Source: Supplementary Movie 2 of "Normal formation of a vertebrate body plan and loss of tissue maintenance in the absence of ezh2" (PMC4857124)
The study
The authors made zebrafish embryos lacking both maternal and zygotic Ezh2 (MZezh2 mutants, nonsense allele hu5670). Ezh2 is the Polycomb protein that places the repressive H3K27me3 histone mark. They ask what it does in early development and in organs such as the heart.

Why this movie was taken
To follow the heart over time in a living MZezh2 mutant; Supplementary Movie 1 is the matching film of a heterozygous sibling. The embryo carries Tg(myl7::GFP), so myocardial cells are green; GFP is long-lived (half-life about 26 h), so green cells need not still be expressing the gene. The fainter, diffuse green elsewhere is not described in the paper. Single panel, fluorescence only, embryo in 0.25% agarose with Tricaine. Imaged overnight between 1 and 2 days post fertilization, one picture every 7.5 min; 140 frames, so about 17 h if each frame is one time point. No clock, scale bar or orientation is given.

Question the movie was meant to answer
In an embryo without Ezh2, how do the shape of the heart and the positions of the GFP-positive cells behave over this period?

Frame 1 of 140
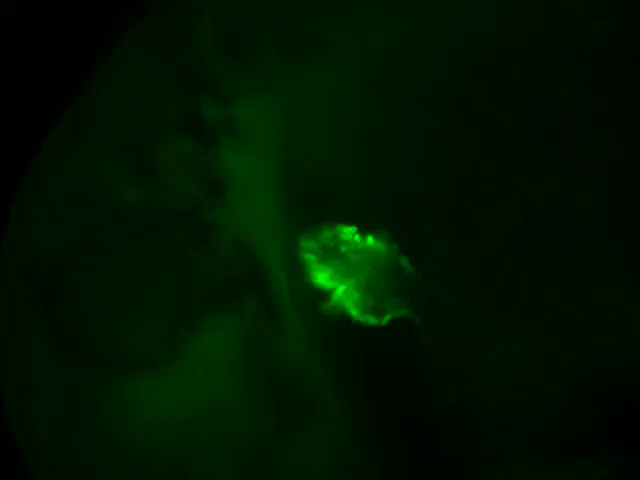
The heart here has already formed: without Ezh2, cardiomyocytes have differentiated, switched on myl7 and gathered into one hollow organ. At about one day, a zebrafish heart is normally a beating tube of one-cell-thick myocardium around cardiac jelly and an inner endocardium. Over the next day it loops, and its atrium and ventricle balloon out on either side of a narrowing atrioventricular canal. That remodelling needs cardiomyocytes to change shape, stay attached to one another and keep their identity. Ezh2 normally helps by marking chromatin with H3K27me3, which keeps genes of other fates silent; the film tests whether the heart can hold its form and its cells without it.

At this point the GFP-positive cells make a compact sac behind the head. Its rim is bright where the wall is probably seen edge-on, and the dimmer middle fits a lumen. A notch on one side may be a chamber boundary, and a thin strand trailing from one end is probably a pole of the tube. Cells along the notched side are smeared while a cluster on the opposite edge stays sharp, so the wall was probably moving during the exposure. The heart's resting shape therefore cannot be read from this frame, and the faint, interrupted far side need not mean thin myocardium.

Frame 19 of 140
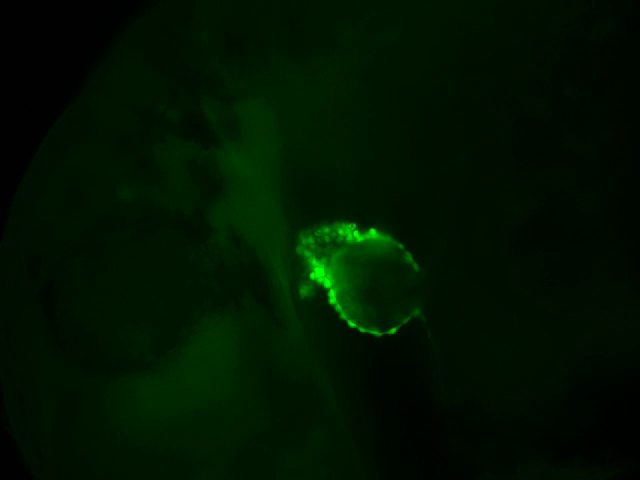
The mutant heart is already beating and already in two unlike parts, and over about two hours it gains GFP-positive cells outside its wall. At frame 2, and in every filled frame since, a distended sac lies away from the head, its wall a single thin row of bead-like cardiomyocytes. Toward the head, small rounded cells are packed in a cluster. The sac is probably the atrium, with the gap and trailing strand at its far end marking the inflow, and the cluster is probably the ventricle. The sac keeps the same size between filled frames, so the compact shape at the start was a contracted phase and not an earlier stage of ballooning. The wall is caught drawn in or smeared again at frames 3, 4, 11, 13 and 18.

Between frames 10 and 11 a single rounded GFP-positive cell comes into view just outside the cluster, already separated from the wall by a dark gap. By frame 14 a fainter partner lies beside it, and both remain. They may be cells that have left the myocardium or part of the outflow end entering focus; neither was seen budding. Rounding of the clustered cells hints at loosened contacts, though a ventricle seen face-on could look similar.

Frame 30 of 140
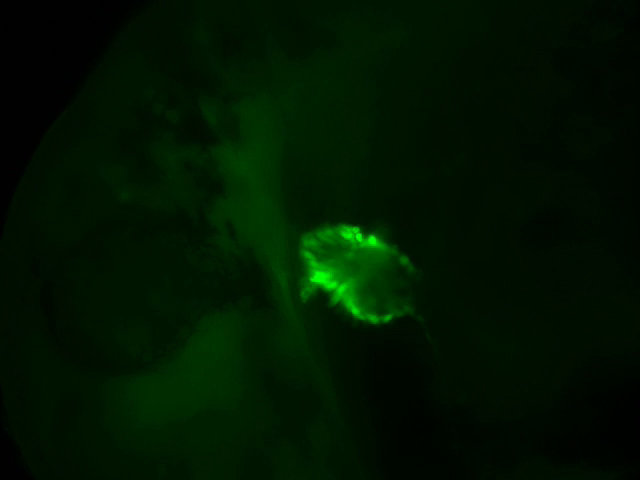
For over an hour the mutant heart is recorded in one relaxed, filled shape, and then it is caught moving again. Cell positions and outline barely change from frame 19 through 28. Given how often the heart was caught moving earlier, such a run could arise by chance if exposures fall mostly in the resting part of each beat, so it is not good evidence that the heart paused.

At frame 30 cardiomyocytes in the cluster and along the waist smear into streaks, the sac is smaller with its lower wall drawn inward, and some cells on the upper edge stay sharp. The surrounding tissue has not shifted, so this is probably a contraction during the exposure: cells lacking Ezh2 seem to have working contractile machinery and enough attachment to move the wall together.

The outside clump has lengthened into a faint tongue that reaches back to the wall by frame 29. When the wall smears at frame 30, the clump's outer end keeps its place and its outline, so the contraction does not pull it along. It may be loosely joined, anchored to tissue outside the heart, or only overlapping the wall in this view.

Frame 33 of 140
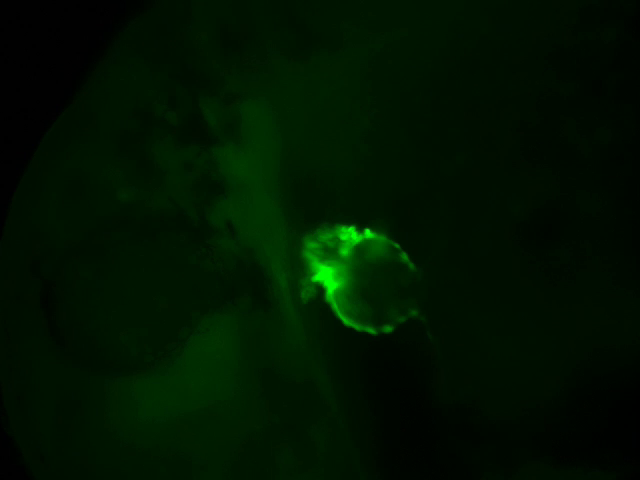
The mutant heart returns to its filled shape and then moves again, so the collapse at frame 30 was a reversible beat rather than lasting remodelling. By frame 31 the sac has refilled and its beaded wall is back in place, and frame 32 is almost identical: cardiomyocytes kept their neighbours through the contraction and recoil.

At frame 33 the cluster and waist cardiomyocytes smear and the waist draws inward, while the sac stays nearly full and an edge now separates it from the cluster. This is probably another phase of the cycle, with the presumed ventricle and atrioventricular junction moving more than the presumed atrium. That fits two chambers moving out of step, though one exposure cannot give the order. Motion in two of four frames is within what chance sampling of a steady beat would give, so it does not show a change of rate.

The outside clump again barely shifts as the waist beside it moves, as it did at frame 30, so it is not firmly tied to that part of the wall.

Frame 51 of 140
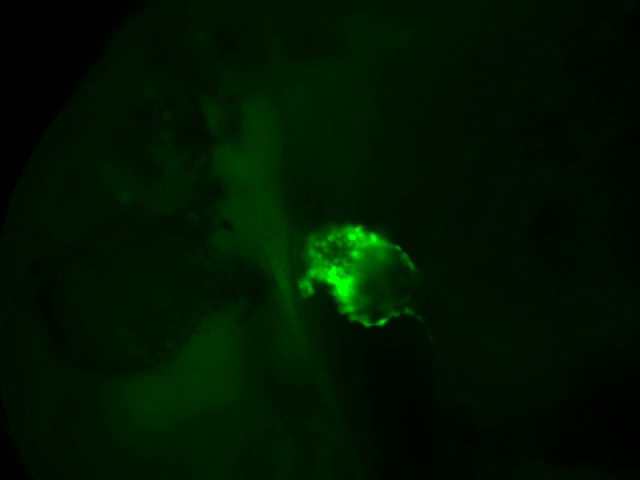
The mutant heart keeps beating and recovering its form for over two hours, and a cell at the ventricle's corner begins to pull away from it. Between beats, the cardiomyocytes return to the same beaded outline, so most wall cells are still attached and pulling together. At frame 51 the sac's lower wall is drawn up and scalloped, as expected when the same row of cells spans a shorter arc. Meanwhile the cluster is broad and its cells are individually resolved as a rounded mosaic. An emptied sac beside a full neighbour fits atrial contraction filling the ventricle, which strengthens those chamber identities. It also suggests the cluster is a chamber wall seen face-on, weakening my earlier hint of loosened contacts there.

The lasting change is beside the waist. The outside clump becomes better defined from about frame 40. A bright wall cell next to it, rounded and seated in the corner through the filled frames, is stretched outward at frame 46 when the wall draws in, and at frame 51 it forms a short bridge from wall to clump. This looks like a myocardial cell being drawn off the wall by the beat, while the clump itself stays put. An outflow end anchored to surrounding tissue could look similar.

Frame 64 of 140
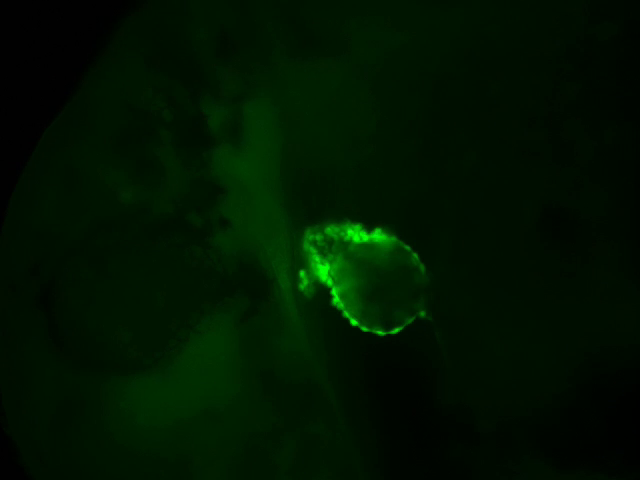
The mutant heart is still beating and refilling, while the cell bridging to the outside clump comes off the wall and the clump separates. At frame 52, with the wall drawn in, the bridging cell is a separate bead between wall and clump. From frame 54 the clump is about twice as bright as before, probably because this cell, and perhaps others, has joined it, though focus may add to this.

The sac is refilled by frame 53, smears and shrinks at 55, and is full again by 62 to 64, with its cardiomyocytes back in a single beaded row. Its filled radius has not changed measurably since the start, so beating has neither enlarged the presumed atrium nor visibly torn the row. The cluster is narrower when the sac is full than it was at frame 51, which again fits two chambers filling in turn.

The clump still lies against the cluster at frame 58, but a dark gap divides them at 61, in a contracted phase, and at 62 to 64, in filled ones. GFP-positive cells are therefore losing contact with the wall, perhaps through weakened adhesion without Ezh2. A thin or out-of-focus link remains possible. Because GFP persists, the clump's signal cannot show whether its cells are still expressing myl7.

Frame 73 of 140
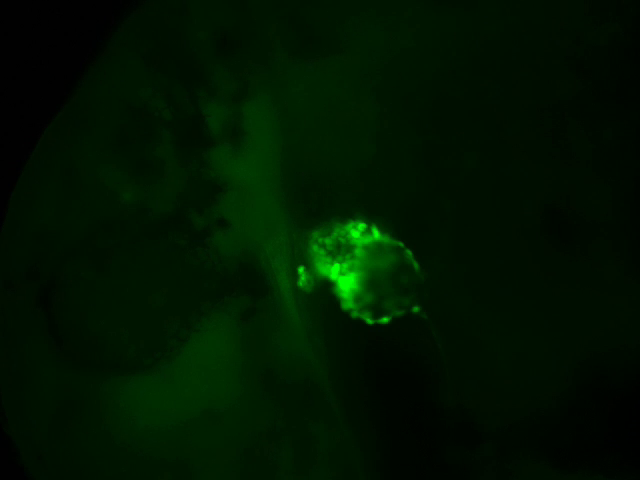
The mutant heart still contracts and refills, but rounded GFP-positive cells now come free of its outer edge near the atrioventricular boundary. The first change is at frame 67, when a small cell stands up on the atrial lip of that boundary and a dimmer one sits in the groove beside it. At frame 70 a rounded cell lies clear of the wall just above that lip. At 71 one lies clear above the ventricle's edge, and at 72 a faint disc is slightly further out. These are filled phases, so the gaps are not made by contraction. The cell at 71 lies nearly half an atrial radius from the one at 70, so either one free cell was carried by fluid or two were shed. Its fading at 72, with the wall still sharp, is probably drift out of focus. Weakened adhesion without Ezh2 is a possible cause.

At frames 69 and 73 the presumed atrium shrinks, the waist cardiomyocytes crowd into a bright mass, and the cluster again broadens into a mosaic. Between those beats the atrium refills to nearly its frame 64 outline, so its thin wall still moves as a connected sheet.

When the waist pulls away at frame 73, the clump on the head side stays put across a wide dark gap with no trace of a bridge. That strengthens the case for lost contact, although unlabelled outflow tissue could still link them.

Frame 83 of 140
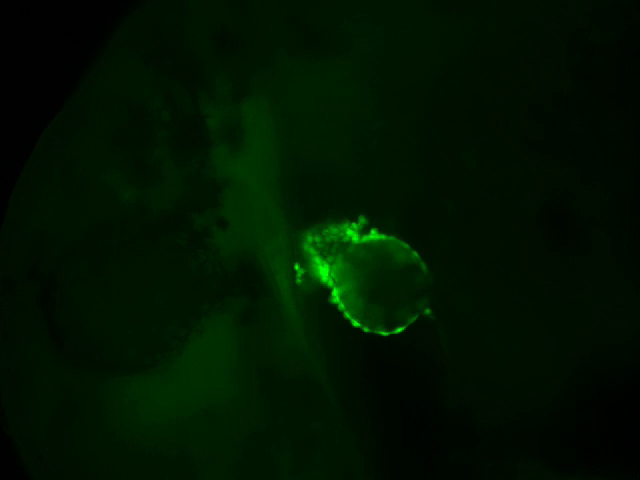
Cardiomyocytes are now budding from the presumed ventricle's outer surface while the mutant heart keeps beating. Near the boundary with the atrium, on the side opposite the detached clump, a low bump of rounded GFP-positive cells becomes a short outward stalk by frame 80. It is present in the contracted heart at frame 81 and the filled heart at 83, so it is not just a phase of the beat. The stalk's base still touches the wall. Beside it, another rounded cell lies clear of the atrial lip at frame 76, and a small one rests on that lip at 78, so the whole rim of this groove seems to be giving up cells, some singly and some in a group.

The older clump loses its dim, out-of-focus part and becomes a thin chain of small beads, in both phases of the beat. It also slides along the front of the ventricle, as it has since it separated. Its cells may be rounding up, scattering or dying, although some could have left the focal plane.

The atrium still refills to a nearly unchanged, continuous outline, with some cells bulging outward near the waist. Loss of cohesion is therefore local so far, probably reflecting weakened adhesion without Ezh2 under the repeated strain of beating.

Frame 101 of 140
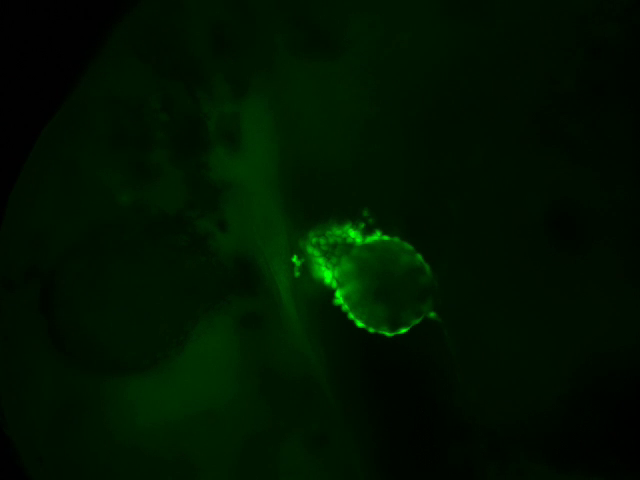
Cardiomyocytes have now left the mutant ventricle as a group. The stalk's outer cells, still touching at frame 83, lie across a clear gap by 85 in a contracted heart. The gap is still there at 86 and 90 in filled ones, so it is not a phase of the beat. Detachment took roughly 15 minutes. Two ring-like cells left at the stalk's base are gone from view by 88, and a smaller bead appears in the groove between the chambers by 98 to 100.

The freed pair drifts outward, and by frames 91 to 93 it has come apart into two cells that move separately. They dim and then brighten again, for example at 95 and 99, so movement through the focal plane probably explains most of the dimming, and myl7 being switched off or cell death need not be involved.

The ventricle's outer edge also becomes more ragged and its cells rounder, probably from weakening contacts, though focus may contribute. The heart still contracts at frame 89, and the atrial wall refills as a continuous row, so cell loss remains local.

The older clump stays a beaded chain, but it is not still: its upper bead slides further along the front of the ventricle while its lower bead lags, so the chain is slowly stretching.

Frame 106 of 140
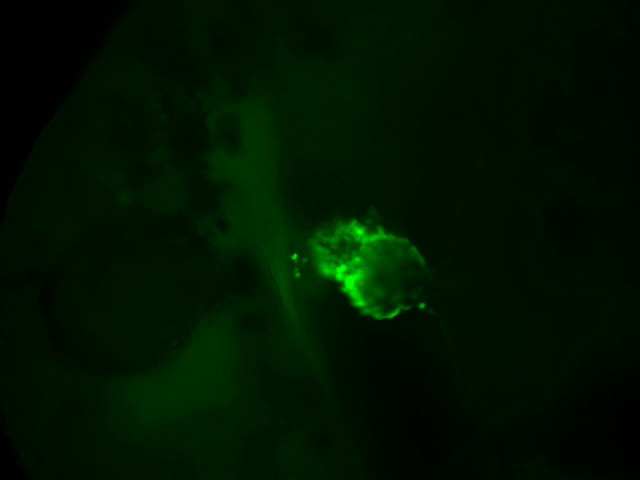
The older group of detached cells is now coming apart, while the mutant heart keeps beating. At frame 101 its GFP-positive cells still touch in a compact chain; from frame 103 they are separate rounded beads, with a fainter one on the side facing the ventricle. This arrangement holds in the filled heart and at frame 106, when the heart contracts, so it is not just a phase of the beat. The cells have probably lost contact with one another as well as with the heart, although fragmentation of dying cells could look similar. The stable form I described at frame 101 was therefore only temporary.

At frame 106 the atrium is drawn in and cardiomyocytes crowd at the waist, so the wall still contracts together after losing cells. The bright inflow cell moves inward too, suggesting it remains tethered despite a dim gap beside it. The ventricle's spiky edge is partly motion blur, so it does not by itself show further shedding.

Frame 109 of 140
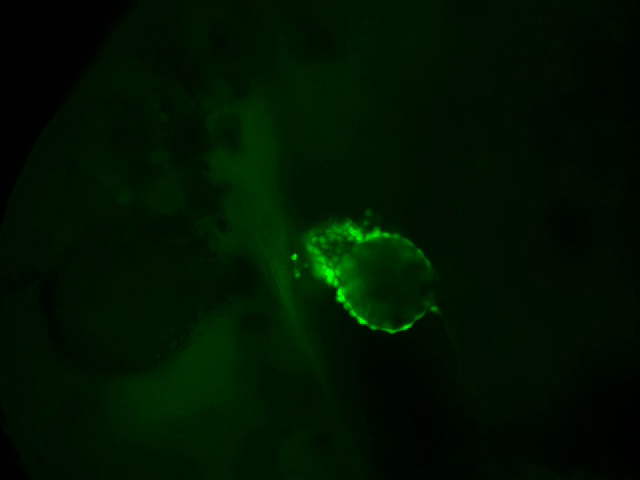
The mutant heart refills and beats again over about 22 minutes, with no clear new cell loss. The atrium, drawn in at frame 106, is a full sac by 107. At 108 its cardiomyocytes blur into a smooth band while it stays nearly full, probably an early or late phase of a beat, and by 109 the same beaded row is back. The thin atrial wall therefore still stretches and recoils as a connected sheet.

The bright inflow cell moves back out and sits against the end of the wall, which strengthens the case that it is tethered. The ventricle's spiky edge at 106 resolves at 109 into rounded, individually outlined cells, so most of that raggedness was motion; the rounding itself remains and may reflect loose contacts.

The two bright older beads hold their positions through every phase, as expected if they no longer feel the heart's pull. The fainter bead on the side facing the ventricle does move, sliding toward the lower bright bead between 106 and 109, so it is not joined to its neighbours. The cell freed from the stalk shifts slightly between phases, perhaps carried by surrounding fluid or held by a thin unlabelled link.

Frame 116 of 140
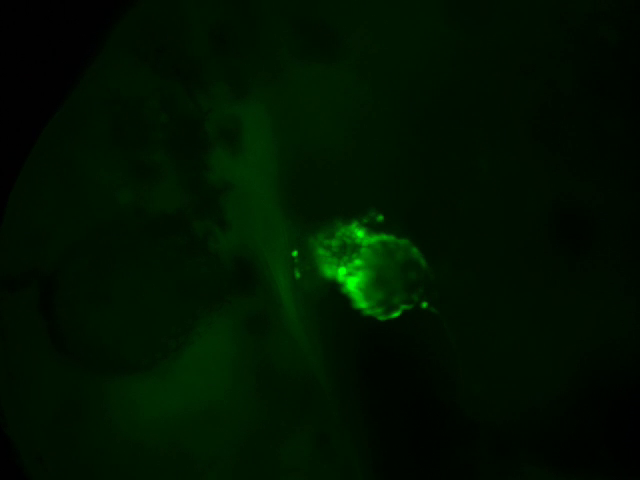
The mutant heart keeps contracting and refilling over about 50 minutes, and another cell comes off the rim of the atrioventricular groove. Through frame 112 a rounded bump stands on the atrial lip of the groove. At 113 the heart is caught in a strong contraction. By 114 the lip is smooth and a bright rounded cell lies free just outside it, while the two dimmer beads shed earlier are still in view nearby. The bump has most likely detached within about 15 minutes, perhaps pulled off by a beat, so this is a new loss and not an old cell returning to focus. At 116 it stays clear of the wall as the wall draws inward.

Between the contractions at 113 and 116 the atrium returns to nearly its earlier outline as one beaded row, so the wall still holds together. At 116 the inflow cell again moves inward with the wall, with the strand trailing from it, so it probably remains tethered.

The two bright older beads keep almost the same places. The faint one that faced the ventricle slides down to lie beside the lower bead by 112 and is barely distinct at 116, perhaps because it drifted in depth.

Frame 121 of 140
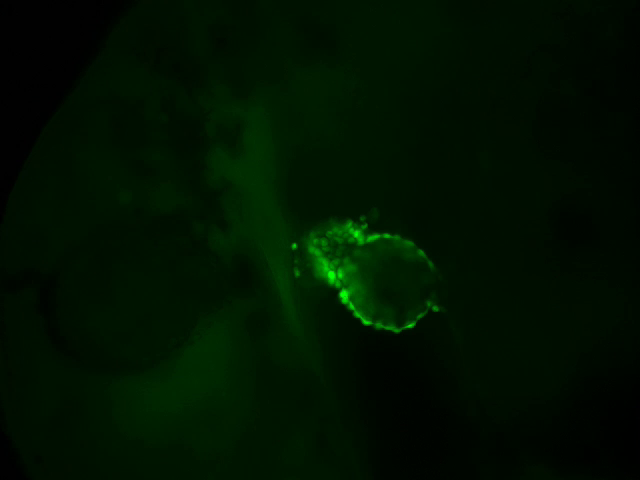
The mutant heart beats, refills and then sits in one filled shape, while cells already shed go on drifting. At frame 117 ventricular cardiomyocytes streak and the waist is indented beside a still small atrium, probably ventricular motion after the atrial contraction at 116. From 118 the atrium is full, and from 119 to 121 its beaded wall and the ventricle's rounded mosaic barely change. This could be a slower or pausing heart, but four similar exposures could also be chance.

The bright freed cell seen at 116 fades by 121 into a faint, broad disc. With the wall still sharp, this is probably drift out of focus rather than death. The two small beads nearer the ventricle sharpen at 117 and 118; they are probably the dim ones already outside the wall, coming back into focus.

At the inflow, two cells now lie side by side where one bright cell dominated. A neighbour may have come into view, or the wall's end may be loosening; division cannot be excluded.

The older beads are also moving: the upper one shifts by about one bead's width along the ventricle's front between 116 and 120 while the lower one stays, so they are now further apart. They are not attached to each other.

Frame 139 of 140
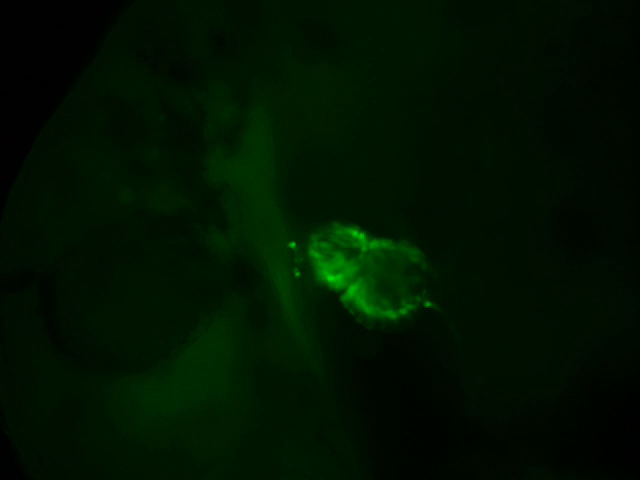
The mutant heart is still beating over these last two hours or so, and it ends with two distinct chambers but fewer loose cells around its edge. The atrium is filled at frames 124, 130 and 136, with nearly the same beaded outline as at 121, and motion at 127, 133 and 139 shows that any pause I suggested was brief. At 139 a faint scalloped row lies outside the brighter, drawn-in atrial wall, so one exposure probably caught the same wall before and during contraction. A deep waist then separates the chambers, at least partly because the atrium is drawn in.

Near the atrioventricular boundary, the loose cells line up as a short stalk at 124. From 127 to 130 a bright rounded mass stands at the ventricle's edge with a tiny bead outside it. By 132 and 133 only small fragments are seen there, and from 134 nothing loose is in view. The mass may have broken up, left focus or settled back into the wall; the frames cannot decide.

The older beads stay beside the ventricle, still detached. The inflow cell moves with the wall and its strand, which argues against that end coming loose. Cohesion therefore fails locally, while the overall chamber form persists. The sibling film shows no loose GFP-positive cells in the frames sampled, so the shedding is unlikely to be normal at this stage.

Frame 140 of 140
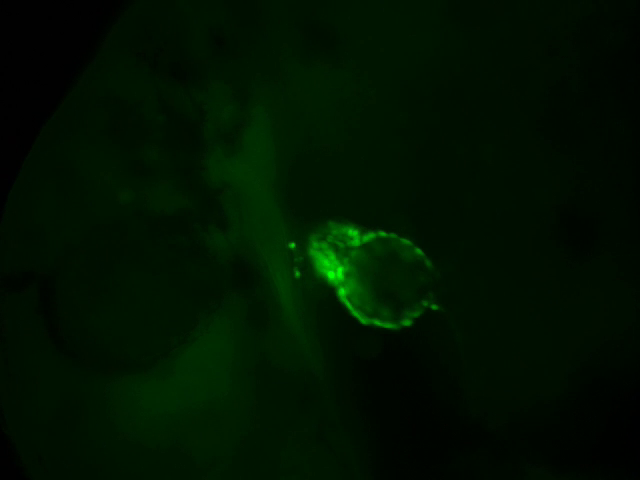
The mutant heart ends the film still beating, with its chambers filling in turn. At frame 139 the atrium was drawn in beside a broad, rounded ventricle. By 140 the atrium is nearly full again, its wall a thin row smoothed by motion, while the ventricle is narrower and its cells crowd toward the atrioventricular boundary. This reversal fits the ventricle having emptied as the atrium refilled, so after about 17 hours the remaining myocardium still contracts, stretches and recoils together.

The waist that looked deep at 139 is much shallower now, so much of its depth came from the beat and not from a settled chamber boundary.

Two inflow cells sit side by side and move outward with the refilled wall, further evidence that they are tethered. The older detached beads have not moved since 139, and no new cell is clearly leaving. Local shedding therefore has not destroyed the pump. The heterozygous sibling's heart also beats to the end but keeps a smooth, unbroken ventricular edge, which links the shedding to loss of Ezh2, although this is one embryo of each kind.

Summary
Without Ezh2, cardiomyocytes still built a working heart, but its wall shed cells locally. The heart was already beating and two-part at the start: frame 1 catches a beat, and frame 2 shows a thin-walled sac, probably the atrium, beside a cluster of rounded cells, probably the ventricle. About a third of frames were caught in motion throughout, and chamber sizes often changed in opposite directions, as expected if one fills the other. A rounded cell appeared outside the ventricle at about 1.2 h (frame 11). A wall cell beside it was drawn off at 5.6–6.4 h (frames 46–52), and the enlarged clump was clear of the wall by about 7.5 h (61–64) and broke into beads by about 13 h (103). Near the atrioventricular boundary, single cells came free from 8.6 h (70–71), a stalk's outer cells at 10.5 h (83–85), and a cell on the atrial lip at about 14 h (112–114). At 17 h the atrium still filled as a continuous row. Weakened adhesion under the strain of beating is my guess at the cause.

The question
In this embryo the heart kept two connected, contracting chambers, but some GFP-positive cells left its wall. Comparing filled phases, the atrium's radius stayed within about 4% throughout, so the larger shape changes, as at 51 and 116, were beats. The whole heart moved away from the head by about a third of an atrial radius without enlarging. I saw no clear further looping, although one view cannot measure it. Total GFP fell by about an eighth, but so did the surrounding tissue's signal, so this is not evidence of lost myl7 expression. In the sibling film, the heart also started with two beating chambers and ended the same way, and 45 sampled frames, most brightened, showed a smooth ventricular edge and no loose cells. Shedding is therefore linked to the mutant genotype, with one embryo of each kind. The movie answers the question clearly for overall form and local detachment, but only partly for the cells' source, fate and number, because focus and beating hide cells.

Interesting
First, shedding seemed confined to the presumed ventricle and the rim of the atrioventricular groove, including its atrial lip, while the rest of the atrial row held. In snai1b mutants, extruding cardiomyocytes are also commonest at the atrioventricular canal, some stay in the pericardial cavity for hours, and stopping the beat reduces extrusion (PMC8216718); in klf2 mutants extrusion also needs contraction (PMC6329608). I am moderately sure of the pattern and unsure that the cause is shared. N-cadherin and desmin staining, and a tnnt2a morpholino, would test it.

Second, the detached cells were not carried by the beat but did move. The older clump slid along the ventricle's front by almost an atrial radius between frames 55 and 140, and from 83 its two end beads moved from about 0.3 to 0.65 of a radius apart as the lower one stopped. Cells near the groove drifted in and out of focus within minutes. The older ones may be crawling on, or carried by, the pericardial lining. I am sure of the movement, not of its cause. Fast volumetric imaging with a pericardial marker and a death stain would help.

Third, the sibling's ventricle far outshines its atrium and saturates the camera, whereas the mutant's ventricle is no brighter than its atrial wall. The mutant ventricle may have fewer cells, a thinner wall or less myl7 expression; MZezh2 mutants do misexpress tbx5a widely (PMC6803366). I am sure of the difference but not its meaning, since the two hearts lie at different angles. Counting nuclei and chamber-specific in situ hybridization would decide.

